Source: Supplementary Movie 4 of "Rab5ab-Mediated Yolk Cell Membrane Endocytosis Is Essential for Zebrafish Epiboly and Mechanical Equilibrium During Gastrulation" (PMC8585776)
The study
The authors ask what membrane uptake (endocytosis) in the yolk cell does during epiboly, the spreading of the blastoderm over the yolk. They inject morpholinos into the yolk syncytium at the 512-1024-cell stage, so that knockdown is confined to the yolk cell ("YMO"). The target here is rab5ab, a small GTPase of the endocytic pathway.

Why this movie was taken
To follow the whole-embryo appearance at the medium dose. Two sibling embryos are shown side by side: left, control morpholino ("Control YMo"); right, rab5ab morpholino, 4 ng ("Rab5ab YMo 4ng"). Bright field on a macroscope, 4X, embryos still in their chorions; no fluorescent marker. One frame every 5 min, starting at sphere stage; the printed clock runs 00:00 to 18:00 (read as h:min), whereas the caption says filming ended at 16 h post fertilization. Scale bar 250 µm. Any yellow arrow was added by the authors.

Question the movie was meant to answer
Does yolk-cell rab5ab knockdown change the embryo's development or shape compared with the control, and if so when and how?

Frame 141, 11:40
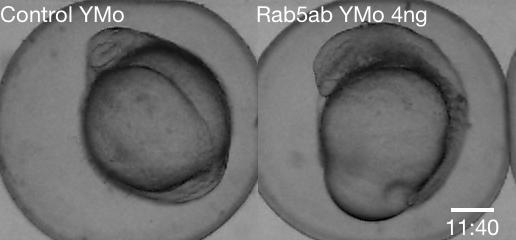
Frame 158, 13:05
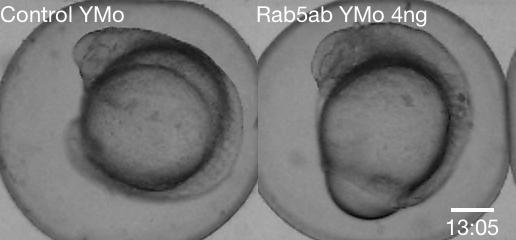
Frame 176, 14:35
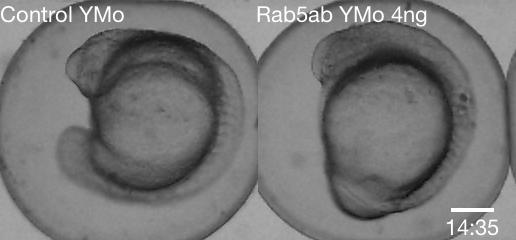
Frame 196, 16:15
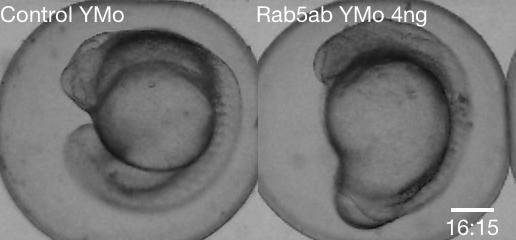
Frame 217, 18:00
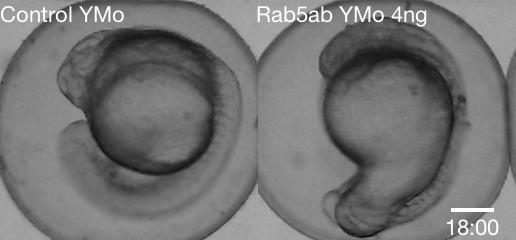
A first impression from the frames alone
Possible very late cover of the bare yolk, hours after the control's tailbud patch appears. Seen: until about 13:05 the vegetal lobe is pale and smooth, with a heavy refractile rim like the bare yolk at 00:00, and a crease sets it off. From about 13:20 to 15:25 the crease becomes a tented fold, fine streaks cross the lobe, the rim becomes less uniform and the flank nick is smoothed away. Established: control closure belongs near the time its tailbud patch appears here, about 06:00. Inference: epiboly in this embryo may be very slow rather than arrested, and may finish during segmentation when no normal embryo does so. Tail outgrowth could be pulling the last tissue over. If so, the medium dose slows membrane removal without blocking it. Compression of still-bare yolk by the growing tail would look similar.

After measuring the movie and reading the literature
Knockdown embryo keeps slowly covering yolk, closure unproven
In one zebrafish embryo with rab5ab knocked down in the yolk, what looks like the tissue edge kept creeping over bare yolk for hours after the control had closed, but then stopped gaining, and a lens-shaped opening seems to remain near the end of the film.

The question was whether a yolk lobe left bare by yolk-cell rab5ab knockdown is finally covered hours late. Only one embryo can address it, with no membrane marker. The decisive tests, a surface-cell label and a tail-outgrowth block, cannot be run here. The test that could be run speaks against completion.

What is seen. In the 4 ng embryo the vegetal yolk stays smooth and dark-rimmed, with two visible margins, a nick on the left flank and the tail tip on the right. From about frame 141 an oblique line joins them across the near face. Between frames 141 and 172 it moves toward the lobe rim at about 40 µm/h on the two normals fitted, while the rim is nearly still, so simple squeezing of the lobe does not account for it. The gap falls from about 220 to 75 µm by frame 183. The late event is therefore the later part of a slow process already under way before 13:20.

Does it close? After frame 183 the gap widens, then stays level, as line and rim move together. A lens about 285 µm long remains at frame 205, with remnants to 217. The rim change taken as cover is temporary and returns near its bare depth. Covered control yolk is clearly paler, but in a different view. Against my reading, a faint second streak, late spots in the lens and a pale bulge after frame 200 leave closure possible, and rotation of the embryo is not excluded.

Other movies. Video 9's membrane-labelled medium-dose embryo also keeps advancing: its bare arc falls from 166° to 113° by 12:20. It slows from 8.2 to 4.9°/h and is still open. So 2 of 2 long medium-dose movies advance long after control closure, and 0 of 2 show completion. The 8 ng embryo bursts.

The paper reports a halt at 70% (n = 45), prints this embryo uncovered at 12:00, and shows a labelled 24 hpf embryo with a dark vegetal region, which argues against routine closure. Supplementary Fig. 3 shows the medium-dose embryo open at 09:00. I found nothing on the margin from 12:00 to 18:00. MZcamsap2a mutants, acting upstream of Rab5ab, are delayed yet complete epiboly, so slow-but-not-blocked is a known outcome.

What is left as new is small: in one embryo the opening goes on shrinking well after the stated halt. That the line is the blastoderm margin is inferred. Cause, including any pull by the tail, is untested.

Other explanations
1. The margin is stalled, and tail extension and lobe deformation change the view. About 25%. For: the paper reports a halt at 70% and the Movie 7 caption an EVL stall; Video 9 is decelerating; the lobe bends; the tail-side arc end moves most; after f184 line and rim move together. Against: in f141-172 the line moves 38-41 µm/h while the rim is nearly still, so simple compression does not account for it. Embryo rotation is not excluded.

2. Complete late closure, by or soon after the end. About 15%. For: a faint second streak runs to the rim at f183-192; extra lines and spots appear in the lens at f209-217; a pale bulge appears beside the lobe from f200. Against: lens persists, gap plateaus, rim depth returns near bare, and the paper's labelled 24 hpf embryo has a dark vegetal region.

3. The line is a fold in already covered tissue, with closure before 12:00. About 5%. Against: the bare-like arc is still 59-64° at f140-148, though rim darkness is a weak cue.

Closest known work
Nearest: PMC8585776 (source, opened): same embryo, same delay, stated as a halt at 70% with an open back. Left as new: the opening in this one embryo goes on shrinking after 12:00, then plateaus.
- PMC12912265 (opened, passages): MZcamsap2a, upstream of Rab5ab, gives elongated embryos, less macropinocytosis and a 1-1.5 h delay, yet epiboly completes. Same: slowed, not blocked. Differs: far shorter delay, completion reported.
- PMC7515633 (opened, passages): nsdhl morpholino at the 1k-cell stage arrests at 95% epiboly (11/11). Same: nearly complete stop. Differs: scored at control bud stage, not through segmentation.
- PMC2652113 (opened, passages): betty boop, a yolk-cell role, rapid constriction and bursting at 50%. Differs in outcome.
- PMC3907431 (killifish split axis; search abstract only, not opened).

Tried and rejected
- Rim darkness as a marker of cover: only a modest drop under known cover, in a different view.
- Rim-radius and half-width maps: dominated by lobe shape and the chorion.
- Dark-arc ventral end as the margin: it does not match the nick. Arc values from f180 are unsafe because the rim blurs.
- Normal through (345,195) after f203: the rim tracker jumps to the edge (232 µm); discarded.
- Video 7 margin tracking: edge positions scatter (71 to 161 px, wide quartiles), so it gives no evidence on stalling.
- Chord by hand, uncertain by about 3-4 px. Video 9 angles lie under drawn arrows and are approximate.

